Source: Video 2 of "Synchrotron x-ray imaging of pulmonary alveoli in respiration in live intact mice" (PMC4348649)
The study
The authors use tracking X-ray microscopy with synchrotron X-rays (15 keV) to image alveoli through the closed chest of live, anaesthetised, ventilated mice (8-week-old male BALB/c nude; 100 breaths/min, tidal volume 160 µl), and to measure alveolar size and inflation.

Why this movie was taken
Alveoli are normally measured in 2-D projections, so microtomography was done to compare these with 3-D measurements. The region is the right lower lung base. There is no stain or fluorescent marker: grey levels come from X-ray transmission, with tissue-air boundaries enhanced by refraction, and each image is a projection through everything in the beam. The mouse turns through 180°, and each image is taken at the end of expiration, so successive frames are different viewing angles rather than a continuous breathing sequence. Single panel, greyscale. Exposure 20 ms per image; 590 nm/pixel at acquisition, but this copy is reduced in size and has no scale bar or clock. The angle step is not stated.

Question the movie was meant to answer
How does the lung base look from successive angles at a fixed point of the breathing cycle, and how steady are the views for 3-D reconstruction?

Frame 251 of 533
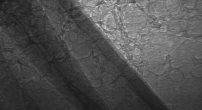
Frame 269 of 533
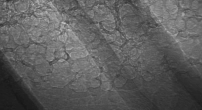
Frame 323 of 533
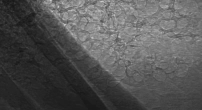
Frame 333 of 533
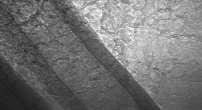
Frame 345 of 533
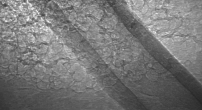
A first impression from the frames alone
A patch of fine, crowded texture with a star-shaped dense node persists among much larger open airspaces. Seen: in close-ups of frames 251, 259, 305, 320, 323, 333 and 350, a small area has much finer grain than the surrounding mosaic. At 320-323 several dense lines meet there in a star-shaped node. Read roughly from the sheets, it keeps almost the same height and drifts only slightly. If the 533 views are evenly spaced over 180 degrees, this interval covers nearly 40 degrees. Inference: accidental stacking of septa should break up over that range, so the crowding may be real. It could be a focus of small or partly derecruited alveoli at end-expiration, a bronchovascular junction, or a point where septa converge and tether the lung. The notes follow lines nearby but do not explain this patch. The tongue is several airspaces thick, so residual overlap remains a strong rival.

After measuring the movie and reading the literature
A real dense knot where lung airspaces meet
Rebuilding the lung edge in 3-D from the movie shows that one crowded patch in one mouse is real tissue with small air pockets where walls between large airspaces meet, but whether it is ordinary anatomy or partly closed alveoli could not be tested.

First, the limits. This is one patch in one lung tongue of one mouse. Whether it is normal needs an end-inspiration tomogram, vessel contrast and other animals, none of which exists here, and a comparison with other wall junctions, which I did not make.

The thin tongue at the base of the right lung carries a small crowded patch, and the question was whether it is a structure or walls seen on top of one another. The patch is visible in frames 251-309 and its dark star at 320-328; in 333-365 it rests on the reconstruction.

Because the mouse turns through 180 degrees, the movie is itself a tomogram. The mirrored last frame matches the first, and back-projection of all 533 views gives sharp airspaces. The crowding survives in three dimensions. It remains in 4 of 4 slices when frames 251-365 are left out, and odd and even views agree at r = 0.91. Chance overlap is rejected as the main cause.

The patch differs from its surroundings mainly in tissue. Interior tissue fraction is about 0.4 against about 0.2, near the field maximum at 3 of 3 thresholds. Local airspace diameter is 7-9 px against 10-18. Other measurements are weaker. The 24 small pockets are twice the window median but below the 95th percentile. The strictest wall threshold puts its maximum elsewhere. Watershed resolved no compartment in the patch. The thick tissue is part of a wall network, not a separate knot.

Sections along the tongue show walls arriving from above and both sides, meeting at the patch and continuing to the margin between large open airspaces, with small round pockets in the wedge. I hold at about 60% that this is an ordinary junction between ductal airspaces filled by small alveoli. The ductal identity depends on an unstated scale. Small subpleural alveoli beside larger ducts are known in mouse lung (PMC7035422).

Of the first reader's suggestions, convergence of septa is seen. A vessel was not isolated. Derecruitment, about 22%, is not excluded: there was no PEEP, airspace numbers fall at zero PEEP in healthy rabbits (PMC6567926), and septa fold at junctions (PMC10070844). A still tomogram cannot show tethering force.

The paper uses this scan only to validate 20 alveolar sizes and does not mention the structure; Figures 1-4 do not show it, and its supplementary figure could not be opened. The structure is real; its cause is untested.

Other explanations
1. Partly derecruited or folded alveoli at end-expiration without PEEP: about 22%. For: tissue fraction about twice the median and near the field maximum, small pockets, no PEEP. Against: resolved pockets are round and open, the site is where walls converge, and small pockets are as numerous in some other windows. The deciding test, end-inspiration tomography, cannot be run.

2. Bronchovascular branch or vein as the main content: about 12%. For: a thick spot about 10 px across at row 48, first or second thickest in the tongue, and thick tissue continuing upward. Against: no tube could be isolated; the thick body is the wall network. No contrast agent.

3. Chance overlap of septa at different depths: about 3%. Against: compact region in 3-D that survives removal of frames 251-365. Stacking of walls within the patch still contributes to the star shape in one view.

4. Reconstruction artefact from ribs, motion or truncation: about 3%. Against: odd and even views agree, r = 0.91; this does not exclude an error shared by both halves.

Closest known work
Nearest: PMC7035422 (opened, passages): cleared inflated mouse lung; subpleural alveoli (37.6 micrometres) over ducts (outer diameter 159.5, lumen 81.6). Same: small alveoli beside much larger ducts under the pleura. Differs: ex vivo, and no dense junction at a thin margin in the passages read. Left as new: one such dense site located in 3-D in a live closed-chest mouse at end-expiration, a descriptive case only.

PMC10070844 (opened, passages): review; septal pleats and piles of capillaries where septa meet, and derecruitment by folding. Same: tissue gathers at septal junctions. Differs: scale of single alveolar corners.

PMC10066015 (opened, passages): live mouse synchrotron tomography, spherical alveoli of 81.6 micrometres, airspace fraction 0.66. Same data type; no focal dense site in the passages read.

PMC9889716 (opened, passages): 3-D reconstruction method for mouse lung at expiration.

PMC8942151 (opened, passages): live rat acinar strain, 6 micrometre voxels, with PEEP.

PMC6567926 (opened, passages): healthy rabbits, fewer airspaces as PEEP falls to 0, read as derecruitment; 47.7 micrometre voxels.

PMC6723999 (opened, passages): same method in an ARDS model.

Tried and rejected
Choosing the axis by kurtosis or variance gave no clear optimum; the mirrored-frame match and edge doubling were used instead. Watershed found 0 compartments in the patch at 3 of 3 thresholds and merged others; multi-scale blob detection replaced it, with a hand-chosen noise cutoff. Isolating the thick spot as a tube failed. A reconstruction from frames 251-365 alone is too limited in angle to read. Supplementary Video 1 could not serve as a control. Not run: comparison with other wall junctions in the same tongue. Dropped as overstated: that the patch is a separate compact knot, and that its pocket count is exceptional.

